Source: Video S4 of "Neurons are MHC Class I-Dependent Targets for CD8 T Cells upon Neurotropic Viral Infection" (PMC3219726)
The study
The authors infect cultured cortical neurons from Lewis rat embryos with Borna disease virus (BDV), add CD8 T cells sorted directly from the brains of BDV-infected Lewis rats, and use live imaging and other assays to ask how the T cells and neurons interact and what follows.

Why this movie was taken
It is a close view of one brain-purified CD8 T cell added to BDV-infected neurons (14 days after infection), made to look at the morphology of the T cell. Red is PKH-26, a lipophilic dye used to label the T cells; green is calcein-AM, loaded into the neurons before the T cells were added. Focus was set on the T cell, so the neuronal network is less visible. Single panel, confocal, 37°C, displayed in Imaris with a grid overlay. Scale bar 10 µm. The printed clock runs from 0 to 5 min 32 s over about 150 frames, so about 2.2 s apart if evenly spaced (the methods give 20 s as a general average).

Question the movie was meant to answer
What shape does a brain-derived CD8 T cell have in a culture of infected neurons, and does that shape change over minutes?

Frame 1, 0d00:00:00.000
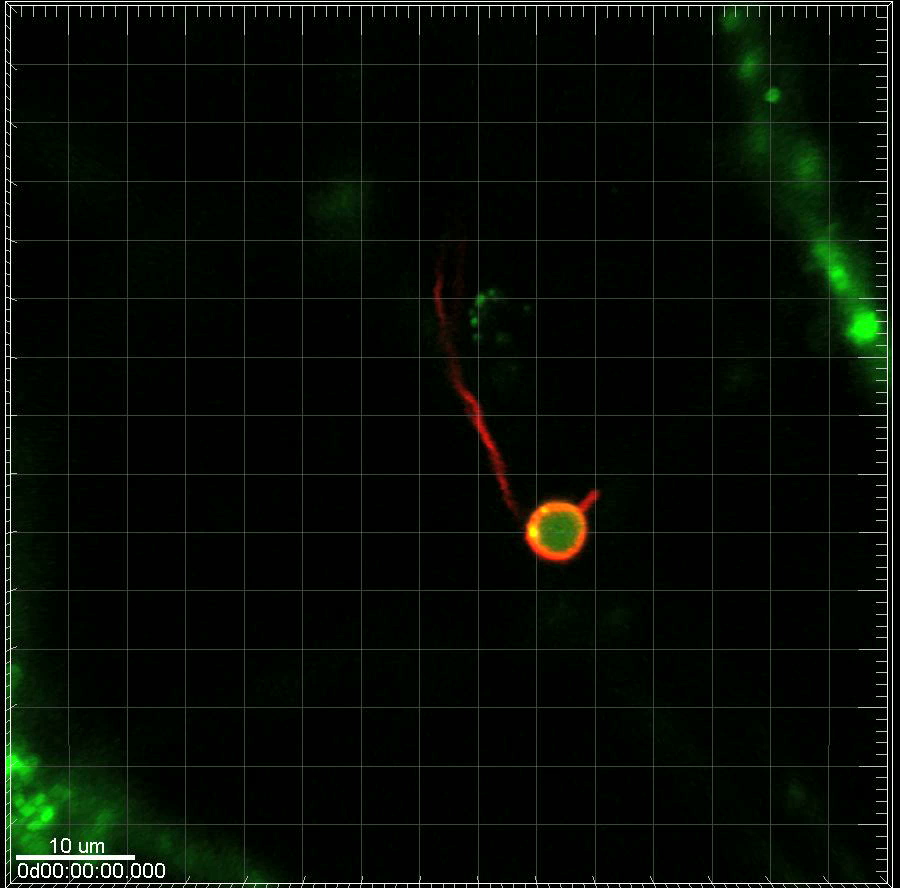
A CD8 T cell that has already entered an infected brain sits here among Borna virus-infected cortical neurons. Such cells use their T-cell receptors to scan MHC class I on other cells for viral peptides, and in other systems a migrating T cell usually polarises, with an actin-rich front and a trailing uropod, then rounds up or flattens when it stops on a target. Borna virus itself is largely non-cytolytic, so the T-cell response drives much of the disease. The movie asks what shape this T cell takes, and whether it remodels over minutes.

At the start the T cell is not in the classic crawling shape. Its body is a compact sphere about 5 µm across, with PKH-26 in a rim around a calcein-filled interior, yet it carries a thin process more than 20 µm long, several times its own diameter, and a stubby one of about 2 µm on another side. A spot rich in both dyes lies in the rim near where the long process leaves, perhaps a vesicle cluster and a trace of polarity. The long process fades and seems to fork distally, probably where it leaves the focal plane. It could be an actively extended protrusion or a membrane tether left behind during migration; one frame cannot decide. The calcein inside the T cell is probably dye taken up from the culture, and would suggest active esterases and an intact membrane. Calcein-filled neuronal structures lie at the field's edges, with no contact resolved in this plane.

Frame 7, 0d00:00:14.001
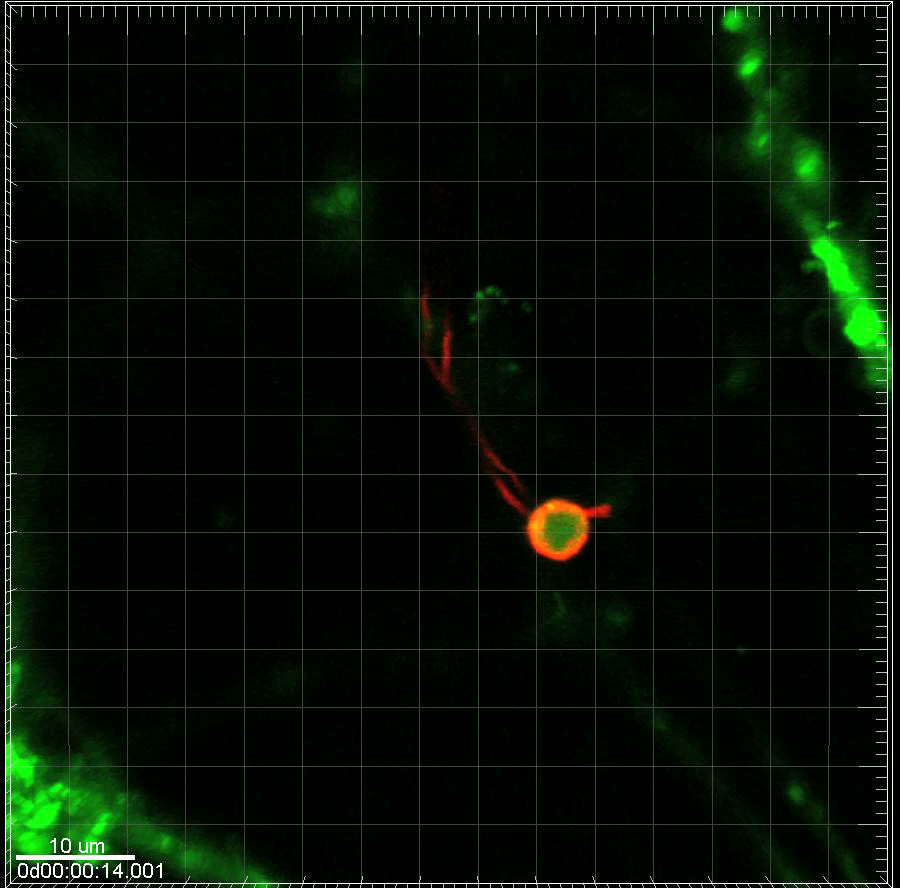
The T cell holds its body still while its processes swing, so the movement is in its thin membrane extensions and not in crawling. The body stays round and in place. The short process pivots by tens of degrees and back within 2-second steps, at roughly constant length (about 2 µm). The long process bends and wavers, with parts disappearing and returning as they leave and re-enter the focal plane.

At times two strands separate near the cell body, and by 14 s two branches diverge distally, so the single process described earlier is probably at least two filaments lying side by side. Sideways swinging this fast, without steady growth or retraction, suggests flexible extensions moved partly passively, by thermal motion or fluid flow, though actin-driven movement at their bases is possible. It makes a taut tether fixed along its length less likely.

Calcein brightens across separate neuronal structures together, which more likely reflects focus or detection than a neuronal response.

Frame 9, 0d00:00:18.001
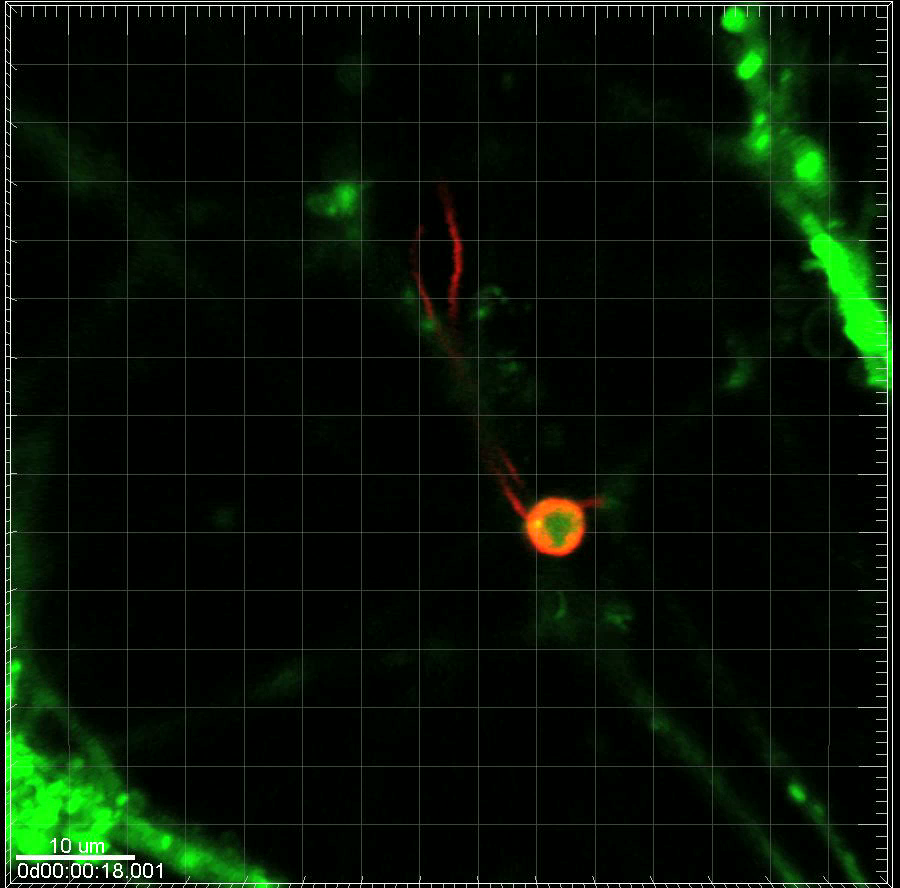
The T cell stays rounded and in place, and its filaments now prove longer than first judged: the farther branch can be followed to about 30 µm from the body, roughly six cell diameters. This is probably not growth. The visible end jumps outward by 10 µm or so within 2 seconds, far faster than actin polymerisation, usually a fraction of a micrometre per second, could push a membrane. The middle of the filaments dims as their far ends appear and fine neurites sharpen, so the focal plane has probably shifted along extensions that slope through depth.

Two strands near the body and two bowed, separated branches distally strengthen the case for at least two flexible filaments.

Faint calcein-filled neurites now show beside the short process's tip and along the middle of the filaments. The T cell may therefore be touching or draped over infected neurites, but nearness in one optical section does not establish contact or antigen recognition.

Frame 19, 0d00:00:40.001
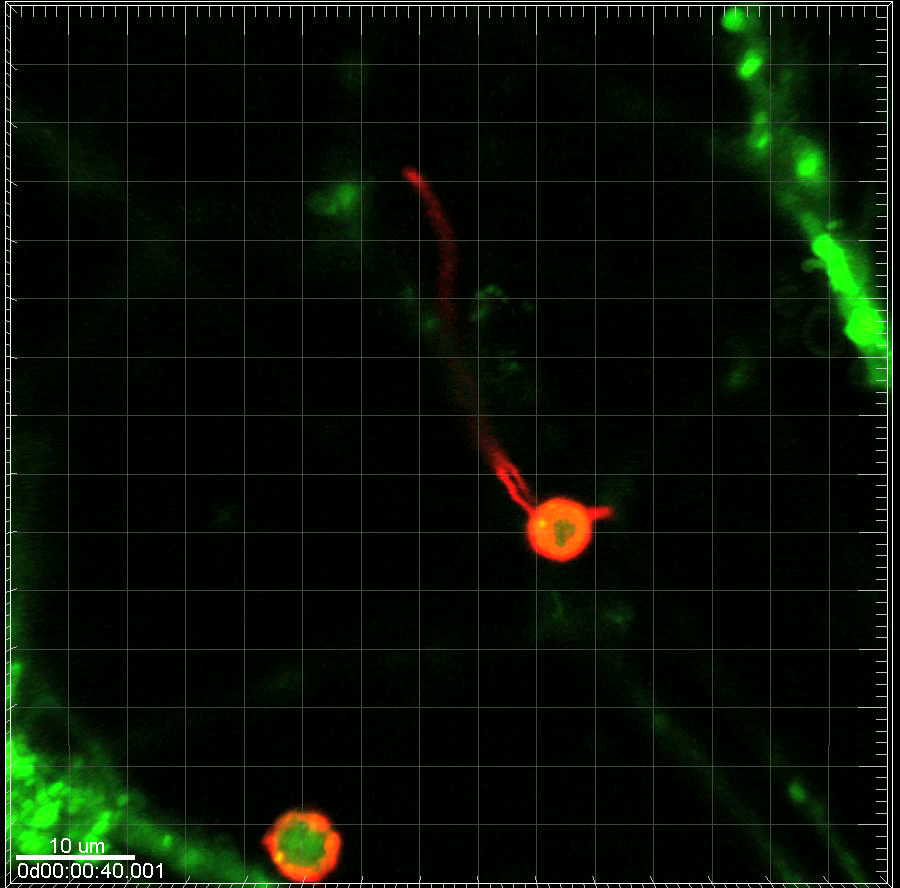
The first T cell keeps its rounded, stationary posture while its filaments flex without lengthening. At 24 s both can be traced almost continuously back to the body, the clearest support yet for two separate extensions; by 26 s one ends about 30 µm out and the other about 26. PKH-26 brightens everywhere at 24 s while calcein holds steady, so detection of the dye probably rose, and the body's fuller, slightly wider look (5.0 to 5.4 µm) is not real swelling. The longer tip stays about 30 µm out through 40 s, which supports focus and not growth as the cause of the earlier jump. It kinks sharply around 36 s, then relaxes into a curve, so at least its distal part is free to move. The shorter filament fades from 32 s, its end showing for a moment as an isolated dot, more likely by tilting out of the plane than by retracting.

A second PKH-26-labelled T cell enters at 36 s beside a neuronal process, round and knobbly, with no long filament visible. It covers roughly 3.5 µm in 4 s, close to 50 µm per minute, whereas T cells elsewhere typically crawl at about 10 to 15. With no polarised front or uropod, it is probably drifting or rolling in the medium.

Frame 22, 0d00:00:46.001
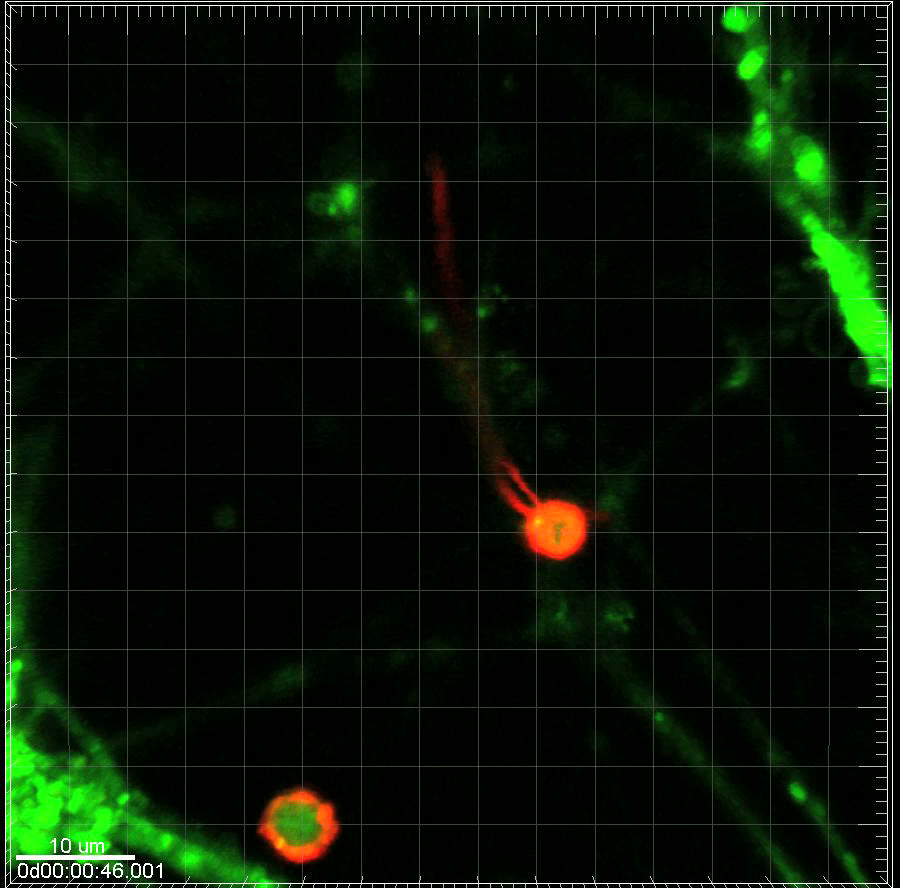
The first T cell stays rounded and parked while its longest filament keeps flexing at constant length. The distal end straightens and swings sideways by 2 to 3 µm within about 4 s, yet its tip stays about 30 µm from the body, which fits a flexible extension with a free end rather than active growth or retraction. Near the body, the two strands remain separately rooted.

By 46 s focus has probably moved closer to the neurites, which sharpen as the filament's tip and the short process dim. Several fine neurites now appear to converge beside and perhaps beneath the round body, and a beaded one seems to run out from it along the line of the filaments. They are the likeliest support for the parked cell, though one section cannot show adhesion. The longer filament's end lies to one side of that beaded neurite and, like the short process, may lie above the network, which weakens the earlier suggestion that these parts drape over neurites.

The second T cell slows to about 1.5 µm in 6 s, near 16 µm per minute, so speed alone no longer argues against crawling. Its surface knobs keep roughly the same arrangement, making rolling less likely than I suggested, but without a clear front or uropod, passive drift remains the likelier guess.

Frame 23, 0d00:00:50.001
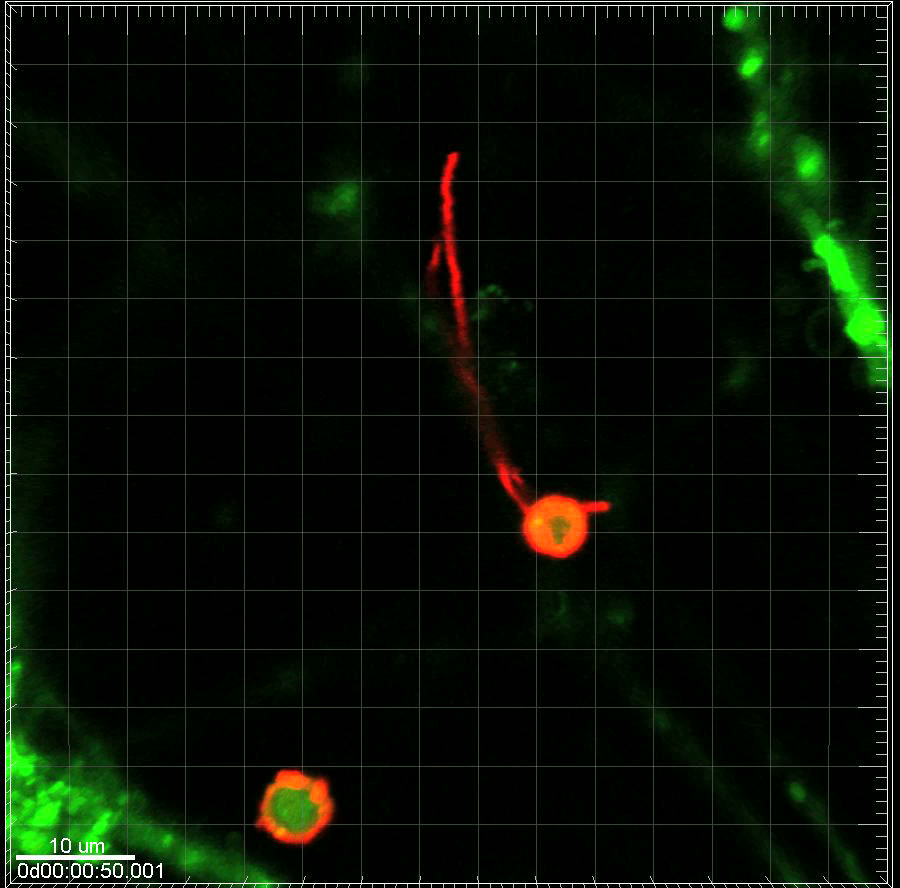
The first T cell remains round and parked, with its filaments still at constant length. The shorter filament is visible again, ending about 23 µm from the body beside the longer one, which still reaches about 30 µm. Its return supports the earlier view that it had left the focal plane and had not retracted. The short process is also sharp again at about 2 µm. All this happens as the fine neurites dim, so these processes probably lie at a different depth from the network, perhaps above it. The filaments' middle stretch stays faint and could bow toward or away from the neurites, so contact there remains open.

The second T cell moves about 1.6 µm in 4 s, roughly 24 µm per minute, away from the neighbouring neuronal process. Its surface knobs keep a similar arrangement, which could reflect membrane blebs or ruffles. It still shows no front or uropod, so drift remains likelier than crawling.

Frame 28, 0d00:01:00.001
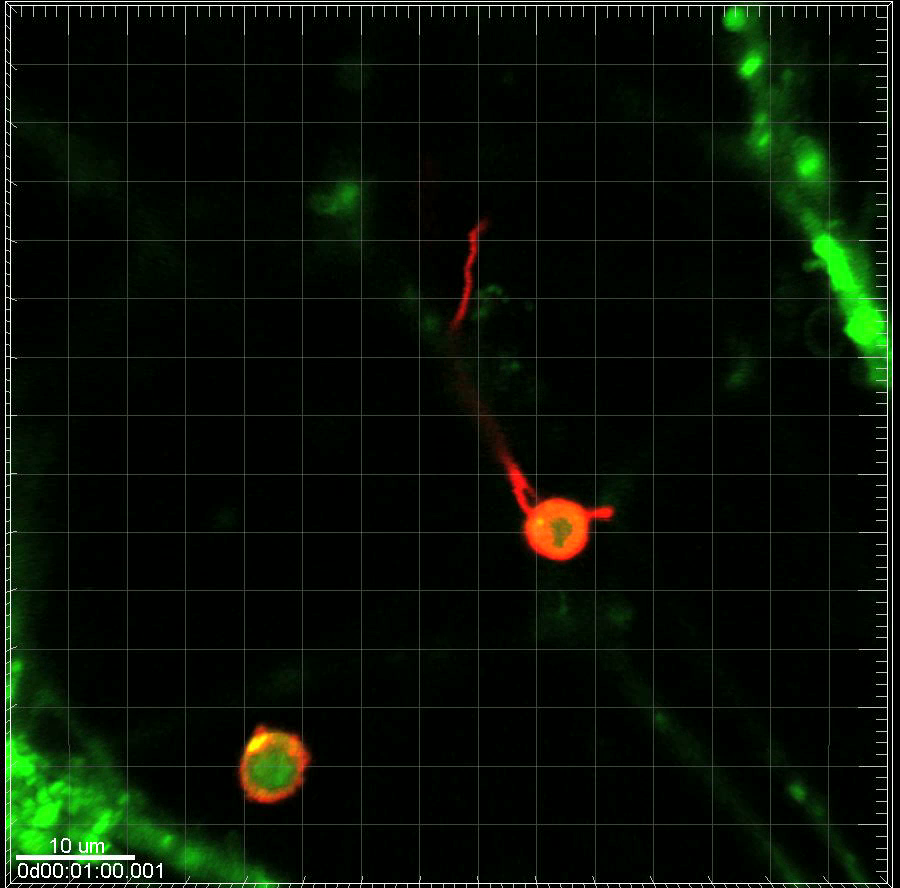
The first T cell keeps its round, parked posture while its two filaments move independently of each other. Around 52 to 56 s, the shorter one appears to kink, cross the longer one and splay out on the other side, a swing of about 5 µm. Its tip stays 23 to 25 µm from the body. The longer filament still ends about 30 µm out at 56 s, then fades almost completely. The neighbouring neurites hardly change, so it has probably tilted out of the optical section and not retracted. Separate swinging ends fit two flexible processes with no lasting distal anchor, although strand identity is uncertain where they cross.

The second T cell keeps moving steadily, about 4 µm in 10 s (24 µm per minute), obliquely away from the neuronal process, so the gap between them widens from about 3 to nearly 6 µm. A patch where PKH-26 and calcein overlap appears near its leading edge by 58 s. This could be early polarisation or vesicles, but a different section through the cell is as likely. With its body still round, drift remains the likelier guess.

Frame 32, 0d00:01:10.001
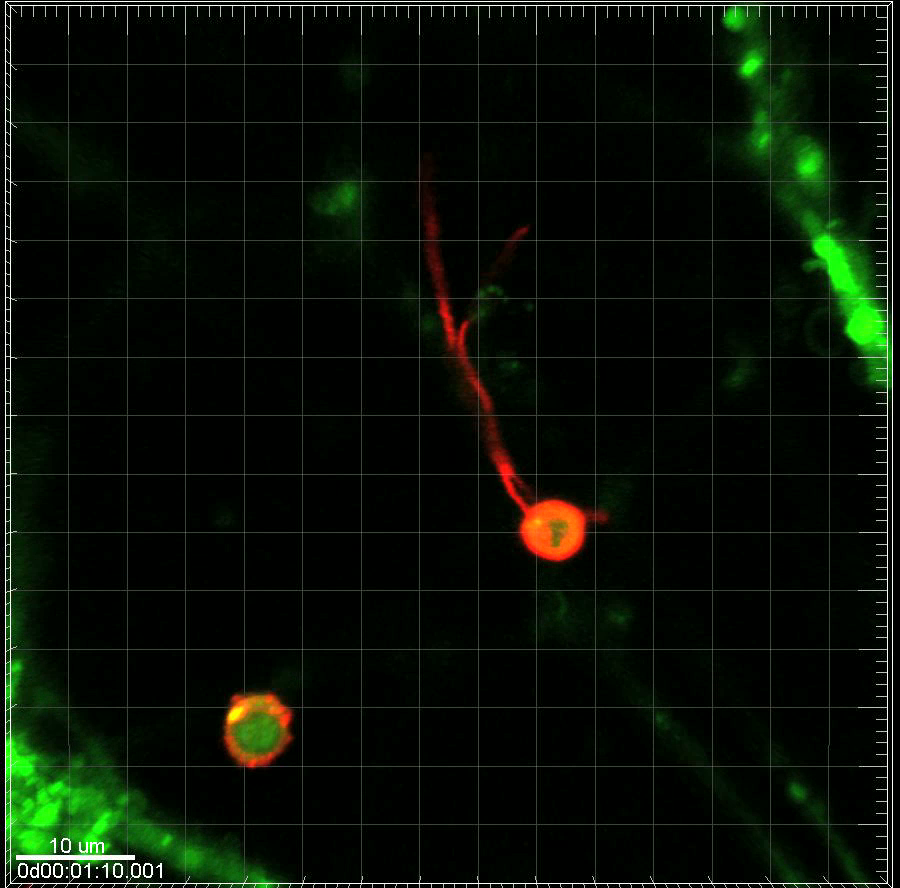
The first T cell keeps its round, anchored posture, and its longer filament was never lost. The filament's tip reappears first, already about 30 µm from the body, and by 1:10 the shaft can be followed almost continuously back. Regrowth would advance from the base, so the filament probably tilted out of the optical section and back; the neurites barely change. The shorter filament swings its tip about 3 µm sideways but still ends about 24 µm out. The two run together for about 15 µm before diverging, and this bend stays in nearly the same place beside small calcein-positive particles. The filaments may stick to each other or to something there, though branching remains possible.

The second T cell moves about 3 µm in 10 s (20 µm per minute), still obliquely away from the neuronal process. Its PKH-26/calcein patch persists, so it is probably a real structure, perhaps vesicles, and not just a section effect as I suggested. The patch and surface knobs hold nearly the same orientation, varying by no more than their scatter from moment to moment, so the cell is carried along without clear turning and without forming a front. Drift remains the likelier guess.

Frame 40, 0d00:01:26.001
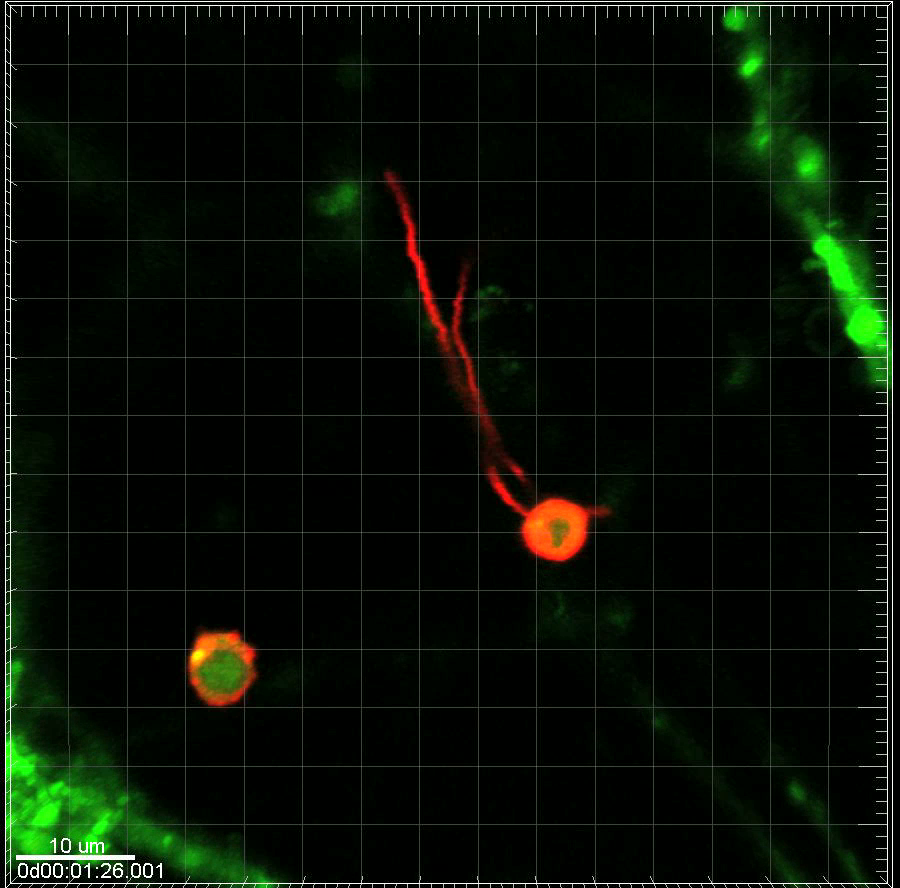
The first T cell stays rounded and parked, and its two filaments now look more like independent extensions than one branched process. By 1:26 they can be told apart near the body and again along much of the middle stretch, and they diverge roughly 10 µm out, where at 1:10 they ran together to about 18 µm. The shorter tip has swung nearly 6 µm towards the longer one, while the calcein-positive particles stayed put. This weakens my suggestion that the filaments stick to each other or to something at that bend. The longer filament still reaches about 30 µm, so bending, and not growth, explains the changes.

The second T cell travels about 6 µm in 16 s, slowly at first, then about 3 µm between 1:20 and 1:24. Its knobs and PKH-26/calcein patch keep nearly the same orientation over more than one cell diameter, so it is not rolling. Its uneven pace and still-round body fit drift in moving medium, though crawling is not excluded.

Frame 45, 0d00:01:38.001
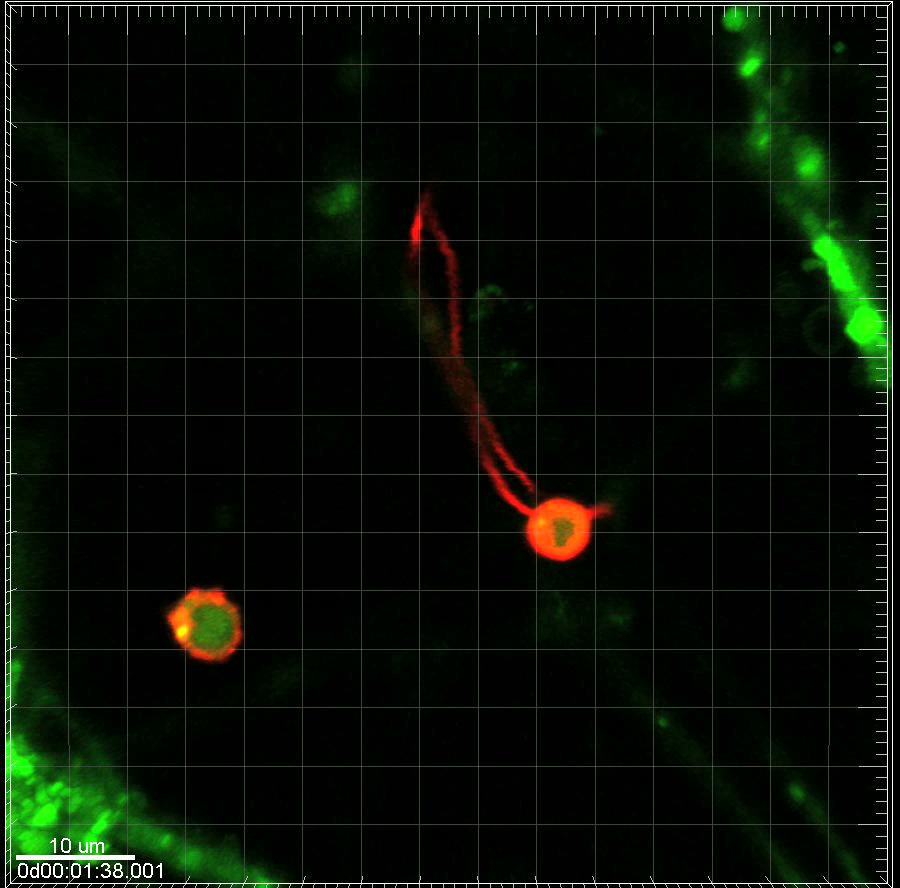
The first T cell remains rounded and parked; only its filaments rearrange. The longer filament holds its position until 1:34, then swings about 3 to 4 µm towards its partner, and by 1:38 the two enclose a narrow loop whose ends meet in projection about 28 µm from the body. The shorter filament's visible end drops back, then reaches outward by several micrometres in seconds, too fast for actin-driven growth. It may be longer than the 23 to 25 µm I gave, with its end usually out of plane, or the longer filament's tip may have folded over it. Touching, and any stable joining, are unproven.

The second T cell travels about 4 µm in 12 s (20 µm per minute) and, mostly after 1:32, turns by roughly 40° within the image plane, its clearest turn so far. Its PKH-26/calcein patch and surface knobs turn together. The corner now beside the patch is probably a rotated knob, not a new front. Such rigid turning favours passive drift, perhaps around a loose attachment.

